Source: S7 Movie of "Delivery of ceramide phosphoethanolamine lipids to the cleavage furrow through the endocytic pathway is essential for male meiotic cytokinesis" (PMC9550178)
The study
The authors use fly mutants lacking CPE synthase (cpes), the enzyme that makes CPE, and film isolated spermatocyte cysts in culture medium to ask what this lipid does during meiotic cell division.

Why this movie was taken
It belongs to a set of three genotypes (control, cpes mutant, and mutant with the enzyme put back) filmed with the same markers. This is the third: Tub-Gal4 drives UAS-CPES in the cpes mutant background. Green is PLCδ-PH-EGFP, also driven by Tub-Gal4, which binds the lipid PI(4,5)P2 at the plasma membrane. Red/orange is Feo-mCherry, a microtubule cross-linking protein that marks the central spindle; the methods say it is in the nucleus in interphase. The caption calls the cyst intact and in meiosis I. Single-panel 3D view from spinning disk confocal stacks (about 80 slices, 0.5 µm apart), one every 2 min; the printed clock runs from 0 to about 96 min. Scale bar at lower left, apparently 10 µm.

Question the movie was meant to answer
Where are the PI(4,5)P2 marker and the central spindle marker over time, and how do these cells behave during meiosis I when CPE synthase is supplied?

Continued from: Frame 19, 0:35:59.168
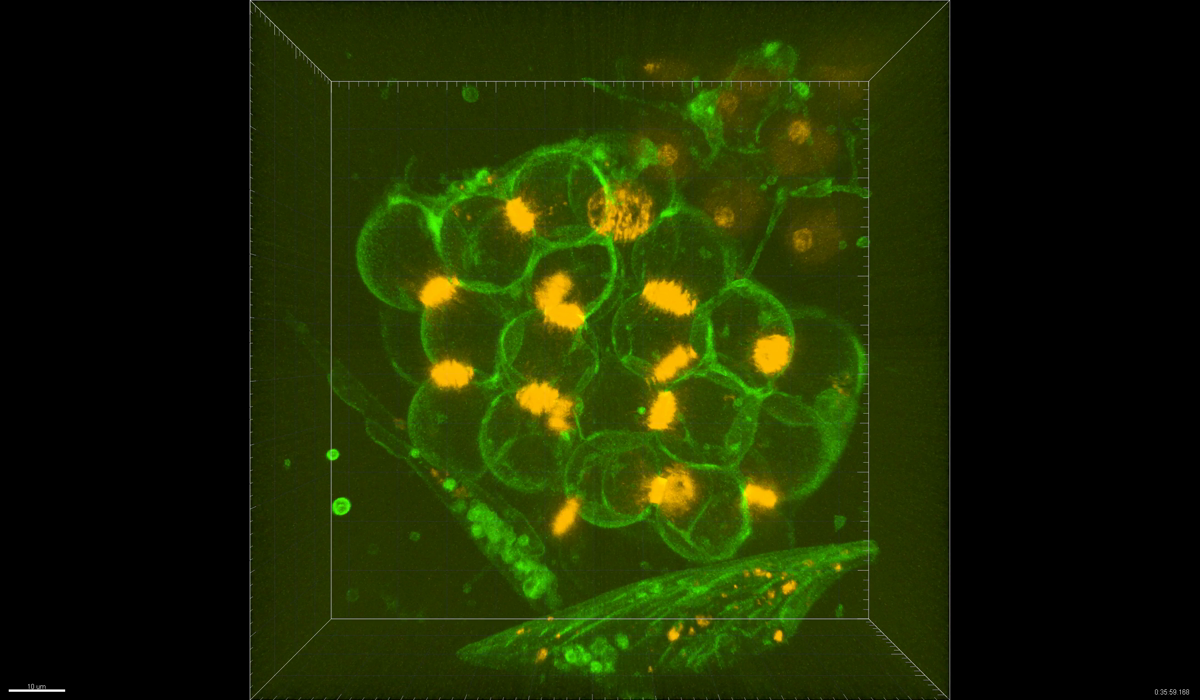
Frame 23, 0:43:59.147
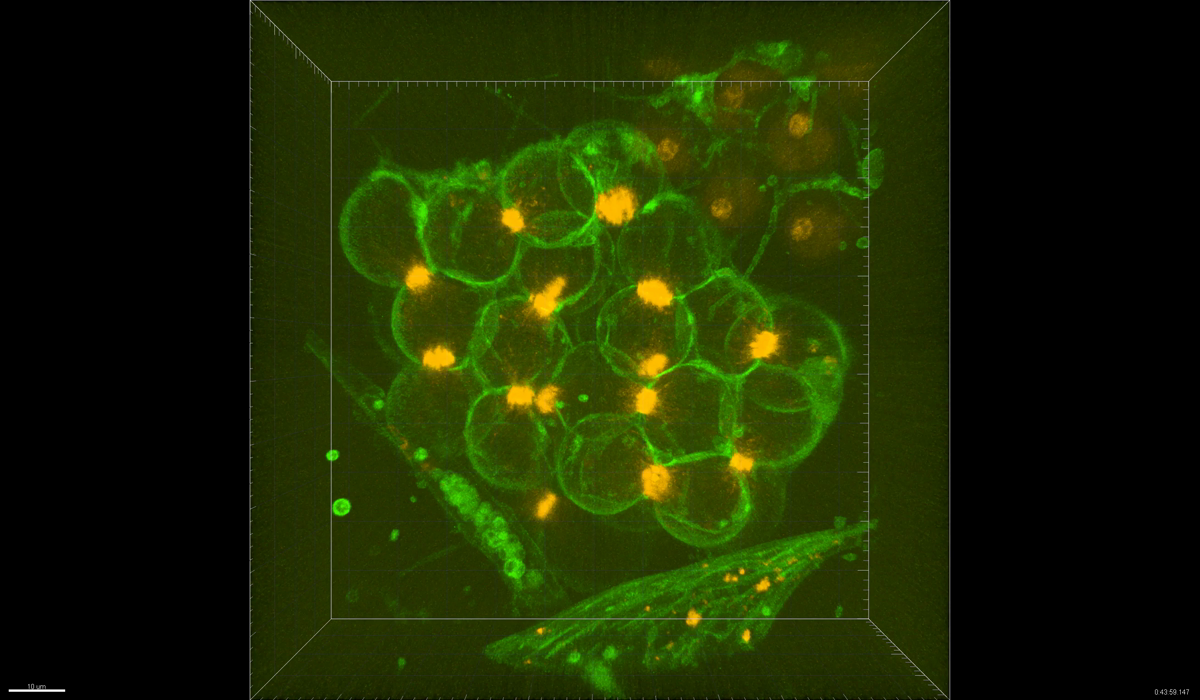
The spermatocytes are bringing furrow ingression close to its end, and the last cell is catching up. Most Feo arrays narrow by a quarter to a third in 8 min: top cell from about 6 to 4 µm, and the laggard's broad central midzone from about 9 to 6.5 µm. The end-on disc shrinks from about 7 to 5 µm in both directions, so rings are still closing. Fine Feo fibres fan from many of these masses into the daughters, probably flanking midzone microtubules.

The cell nearest the younger spermatocytes changes most. Its scattered bundles coalesce into a dense mass, about 11.5 to 7 µm across, now lying between PI(4,5)P2-marked lobes, probably a furrow.

The overlapping disc slides across the leader's midzone as the cyst turns, so its central gap can no longer be judged.

PI(4,5)P2 now outlines rounded daughters at many midzones, without visible regression. Fly male germ cells normally stop at ring canals, so full separation is not expected.

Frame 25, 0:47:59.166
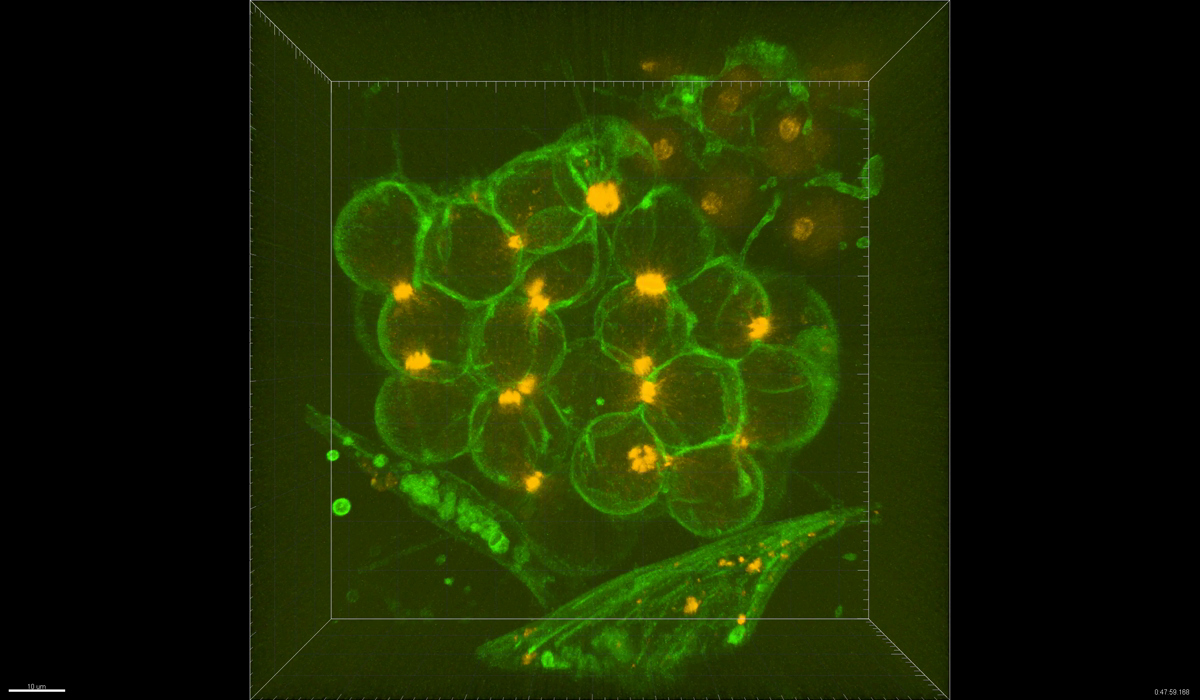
Cytokinesis is now near completion in the most advanced cells, and their central spindles are probably beginning to disassemble. The top cell's midzone shrinks from about 4 to 2.5 µm, and the one at the cyst's lower right, in the cell next to the leader, shrinks similarly while its Feo dims to a faint spot at the junction of PI(4,5)P2-marked daughters. In other dividing cells, late midzones lose cross-linked microtubules, which could explain this fading.

Elsewhere constriction continues more slowly: the cell nearest the younger spermatocytes goes from about 7 to 6 µm, and the laggard's broad central midzone from about 6 to 5.5 µm.

A large mass near the lower edge resolves into a disc of separate Feo clumps and a small spot between two daughters. The disc is the overlapping cell's, and the spot is probably what remains of the leader's midzone. The three cells that gathered Feo first are thus the three furthest on. The disc shows dim gaps at 46 and 48 min, so its bundles probably stay in separate groups around a sparse centre as the furrow closes.

PI(4,5)P2-marked daughters stay round, with no visible furrow regression.

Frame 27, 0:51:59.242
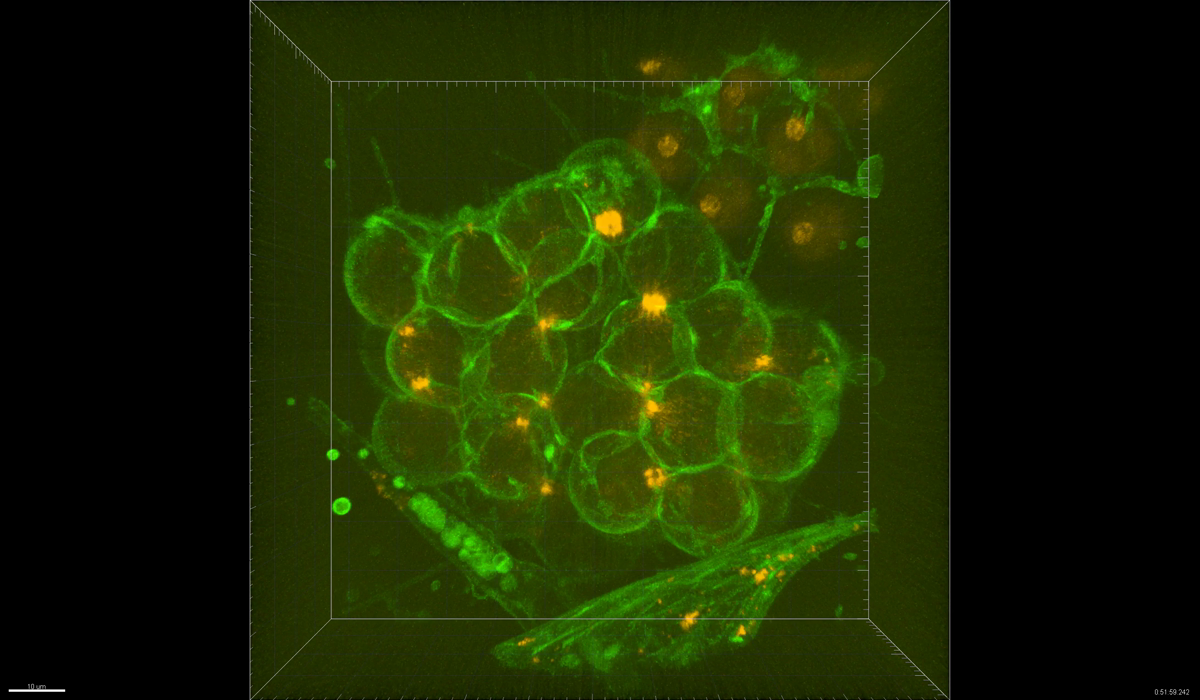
Central spindle disassembly is now spreading through the cyst as furrows near completion. The upper-left midzone fades from a compact Feo spot at 48 min to a trace by 52 min, and the lower-right one nearly disappears between its PI(4,5)P2-outlined daughters. Most others shrink and dim, several to 2 µm or less. Bleaching alone is unlikely, because the late cell's Feo mass and the younger cells' nuclei stay bright. Feo is probably leaving as cross-linked microtubules come apart; streaks still fan from one central midzone into a daughter.

The later cells are still constricting: the one nearest the younger spermatocytes goes from about 6 to 5 µm and the broad central midzone from about 5.5 to 4 µm. The clumped disc shrinks from about 5 to 4 µm but keeps its dim centre, supporting bundles arranged around a gap.

PI(4,5)P2-marked daughters remain separately outlined even where Feo is nearly gone, so furrows do not visibly regress as midzones fade.

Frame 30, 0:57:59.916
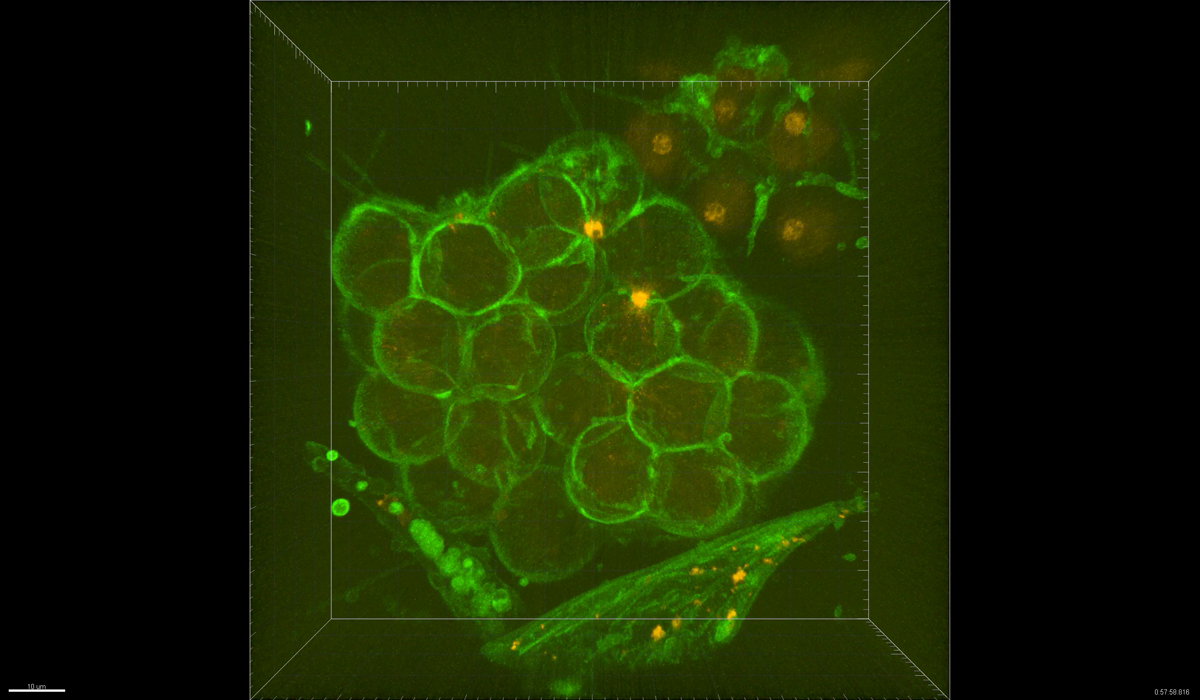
The spermatocytes have dismantled nearly all their central spindles in 6 min, while the two latest midzones persist. In the cells that gathered Feo together at 8–10 min, Feo dims sharply by 54 min, is reduced to traces by 56 min and is almost gone by 58 min. The order of loss follows the order of assembly: the leader, its neighbour and the top cell, which gathered fibres by 0–6 min, had lost most of their Feo by about 50–52 min. Each midzone that can be followed has therefore lasted about 45–50 min. That favours a programme timed within each cell from about anaphase onset over one exit signal reaching the whole cyst at once, though no cell-cycle regulator is labelled. Feo does not visibly re-enter daughter nuclei; only faint speckles remain in the cytoplasm.

The clumped disc breaks into a few clumps and fades while still about 3 µm wide, so its bundles come apart rather than being squeezed to a point. That would fit a furrow stopping at an open ring canal, though the canal is unlabelled.

The cell nearest the younger spermatocytes shrinks its mass from about 5 to 3.5 µm, now with a dim notch, and the laggard's broad central midzone narrows slightly.

PI(4,5)P2 still outlines round daughters, and others come into view at the lower edge. No furrow visibly reopens after its midzone is lost.

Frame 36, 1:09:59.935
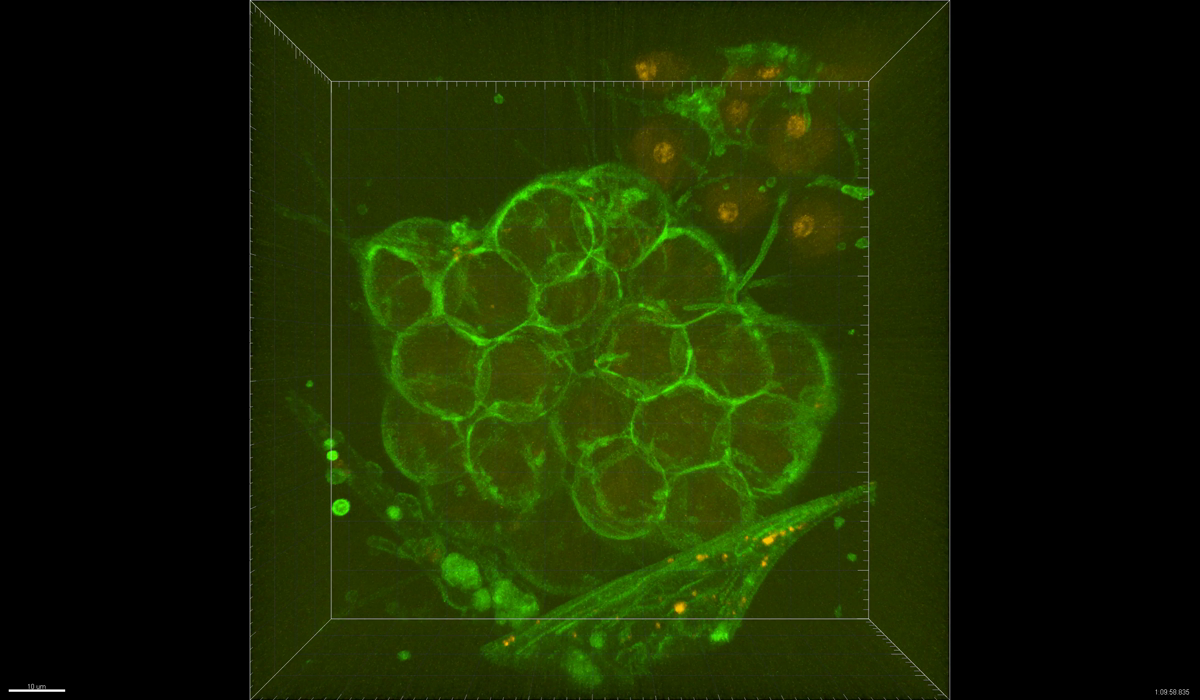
The last two spermatocytes have dismantled their central spindles, so Feo midzones are now gone throughout the cyst and the daughters are probably in the short interval before meiosis II. In the cell nearest the younger spermatocytes, Feo shrinks from a notched mass to a small spot by 62 min and a trace by 64. The laggard's broad central midzone loosens into faint fibres by 62 min and is nearly gone by 66, as its bundles probably come apart and release Feo. Bleaching cannot explain this local loss, because the younger nuclei remain bright.

These two lose Feo roughly 8 min after most sisters, and both were also late to organise it. The laggard's fibres appeared about 5 min after those of most sisters, so its midzone lasted about 50 min, close to theirs. Late assembly leading to late disassembly supports timing within each cell, despite the cytoplasm that ring canals probably share.

Feo does not visibly concentrate in daughter nuclei, which may mean they have not returned to an interphase-like state. PI(4,5)P2 still outlines separate, rounded daughters, and membrane strands converge where the late midzone was. No furrow visibly reopens, consistent with stable meiosis I cytokinesis when CPE synthase is supplied.

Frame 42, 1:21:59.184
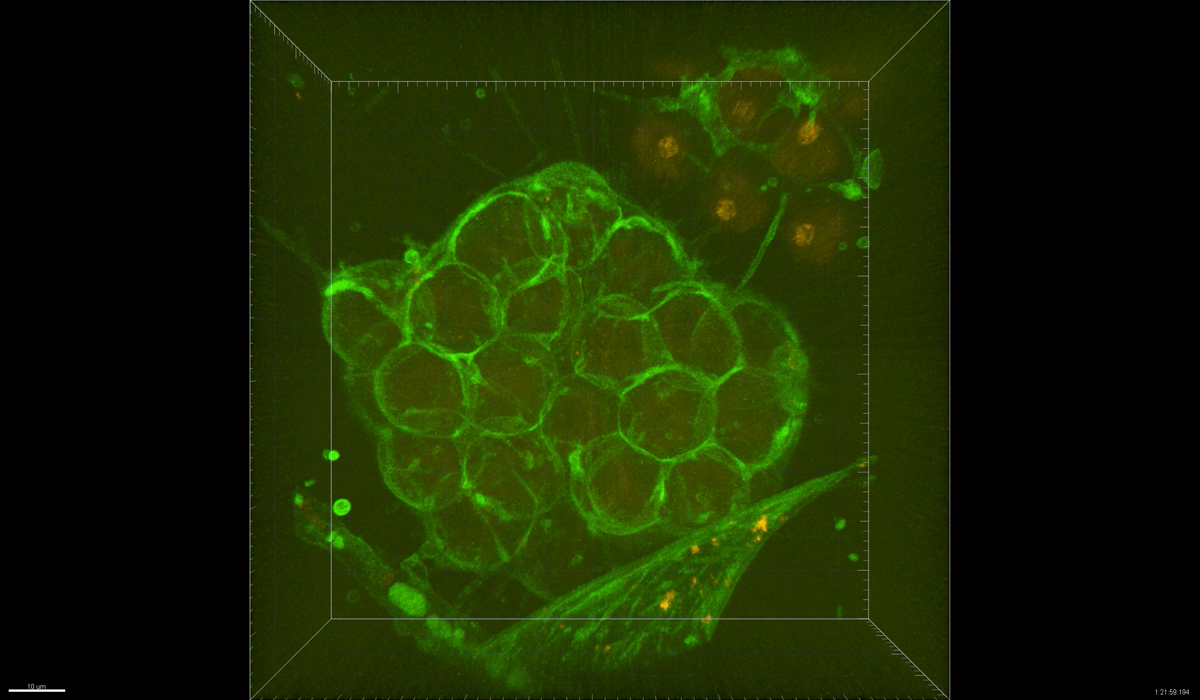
The spermatocytes' daughters stay separate and rounded for another 12 min, probably still between the two meiotic divisions or early in meiosis II. Feo forms no new midzone and does not visibly concentrate in daughter nuclei, remaining diffuse with faint specks, while the younger cells still hold it in nuclei. The daughters therefore do not appear to have returned to the younger cells' state, although chromosomes and nuclear envelopes are unlabelled.

PI(4,5)P2-marked membrane encloses daughters roughly 16 µm across. Halving the volume of a 20 µm sphere predicts about that size, so their size fits completed, fairly equal division. No pair visibly re-fuses.

Near the cyst's lower left, PH patches give way to a bright focus at a cell border by 1:16, which becomes a weaker streak by 1:22. This is probably folded or overlapping membrane, perhaps partly from cyst cells; a real local rise in PI(4,5)P2 cannot be distinguished. The cyst also shifts and turns, bringing lower daughters into view.

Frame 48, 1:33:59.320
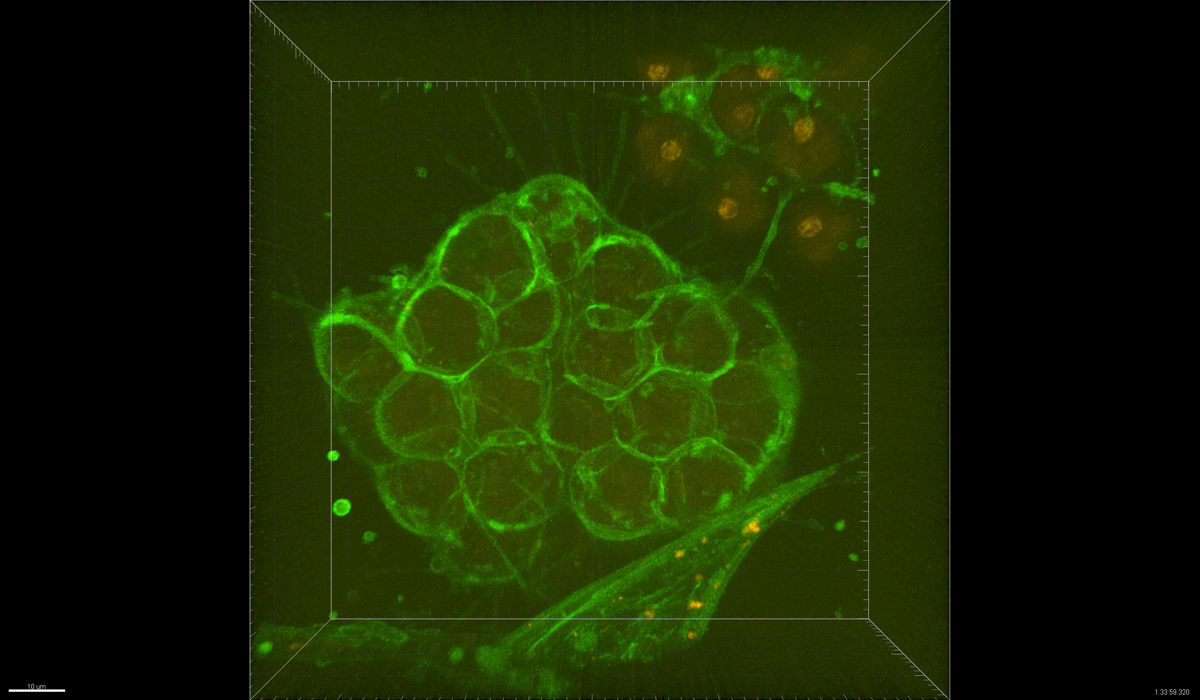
The daughter cells hold their separation for another 12 min without starting a visible new division step. Feo stays diffuse in them, with only faint specks and no new midzone or nuclear concentration, while the younger spermatocytes keep it nuclear. The daughters are therefore probably still between divisions, or in meiosis II before anaphase; without a chromosome marker, the frames cannot decide.

PI(4,5)P2 still encloses rounded daughters, and no pair visibly re-fuses 28 min or more after the last midzone disappeared. Furrow stability thus no longer depends on a Feo-rich central spindle, probably because stabilised ring canals now hold the membrane, though these are unlabelled. This supports successful meiosis I cytokinesis with CPE synthase supplied, but attributing it to the enzyme needs the mutant and control movies.

Some PH outlines sharpen while the lowest daughter fades as the cyst shifts, so these are probably view changes. The lower-left streak also changes shape and position, favouring folded or overlapping membrane over a lasting local PI(4,5)P2 rise.

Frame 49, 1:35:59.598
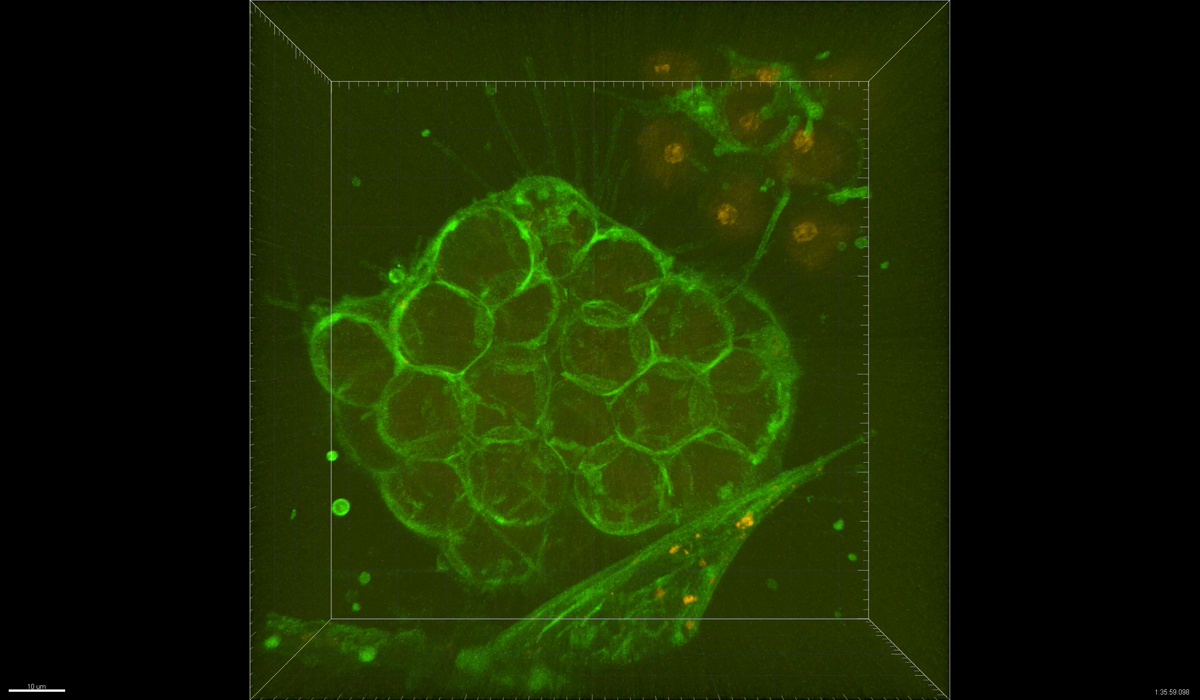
The daughter cells remain separate and rounded as the movie ends, with no new division step in these last 2 min. Feo stays diffuse, forming neither midzones nor visible nuclear concentrations, so meiosis II anaphase has not visibly begun. The younger spermatocytes still keep Feo nuclear.

PI(4,5)P2 encloses each traceable daughter about 30 min after the last midzone vanished, and no pair visibly re-fuses. The lowest daughter, which had faded, is outlined more clearly again, supporting a change of view rather than loss of membrane PI(4,5)P2.

Several neighbours share lens-shaped PH patches that persist and change width as the cyst turns. These are probably flattened contact faces seen obliquely, a better explanation for some ribbons than the folds or cyst cells I first suggested.

Across the movie, midzones assembled, furrows closed around them and the membranes stayed closed after Feo left. Cells supplied with CPE synthase therefore appear to complete meiosis I cytokinesis, although the ring canals are unlabelled, and showing that the enzyme is responsible requires the mutant and control movies.

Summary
Spermatocytes in one cyst carry out meiosis I nearly together. Microtubule bundles cross-linked by Feo form a central spindle, and a furrow, probably drawn in by an actomyosin ring, closes around it. At 0 min Feo is diffuse inside rounded cells outlined by PI(4,5)P2, except for faint fibres in one. Between 2 and 14 min all the cells that can be followed gather Feo fibres, which mature at different rates into dense plates or rings. The leader furrows by about 16 min, and by 28 min most midzones, about 16 in all, are narrowing, from roughly 12–14 µm to 2–6 µm by 48 min. PI(4,5)P2-marked membrane follows them inward. The central spindles then come apart in about the order they formed: the first three by about 52 min, most others by 58 min and the last two by about 66 min. Rounded daughters remain separately outlined until 96 min, with no visible furrow regression and no new midzone. Ring canals probably still join them, as is usual in fly male germ cells; in the rescue movie filmed with myosin, open rings persist after Feo is lost.

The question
The movie answers this partly. PI(4,5)P2 marks the plasma membrane throughout, including furrows and the daughters' outlines. Feo is diffuse at first, occupies the midzones from about 2 to 66 min, and is diffuse again afterward. The 22 min frame shows plates and early furrows, 36 min constriction with membrane at plate ends, 58 min nearly all midzones gone, and 96 min separate daughters. Cells supplied with CPE synthase therefore appear to complete meiosis I cytokinesis. The control movie with the same markers looks alike, with midzones shrinking to spots. In the mutant movie Feo bands form, but many stay broad, become one-sided or fray, and cells near their original size remain at 64 min. This comparison supports rescue by the enzyme, but it rests on one cyst of each genotype. Overlapping cells also hide some furrows, and ring canals and chromosomes are unlabelled.

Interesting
1. Midzones disassemble in about the order they assemble. Those followed from assembly to loss last about 45–50 min each, including the laggard's, although fibres first appear over about 13 min. This suggests a timer in each cell, started near anaphase, rather than one exit signal for the cyst. I am confident of the timing, not the cause. A cyclin B reporter, or delaying anaphase in single cells, would test it.

2. Several midzones seen end-on begin as rings with dim centres. One fills in as it compacts, while another keeps a gap until it breaks up about 3 µm wide. Peripheral and interior microtubules of fly spermatocytes are known to coalesce as the furrow ingresses (PMC8870657), which could explain the filling. Confidence is moderate, because tilt, overlap and a saturated display alter the view. Slice-by-slice imaging with tubulin would show whether microtubules or only Feo are sparse at the centre.

3. Feo does not visibly concentrate in daughter nuclei for 30 min or more after midzone loss, while younger spermatocytes keep it nuclear. Daughters may hold an intermediate state between divisions, or already be in meiosis II. Confidence in the state is low. Nuclear-envelope, import and chromosome markers, followed through meiosis II, would decide.

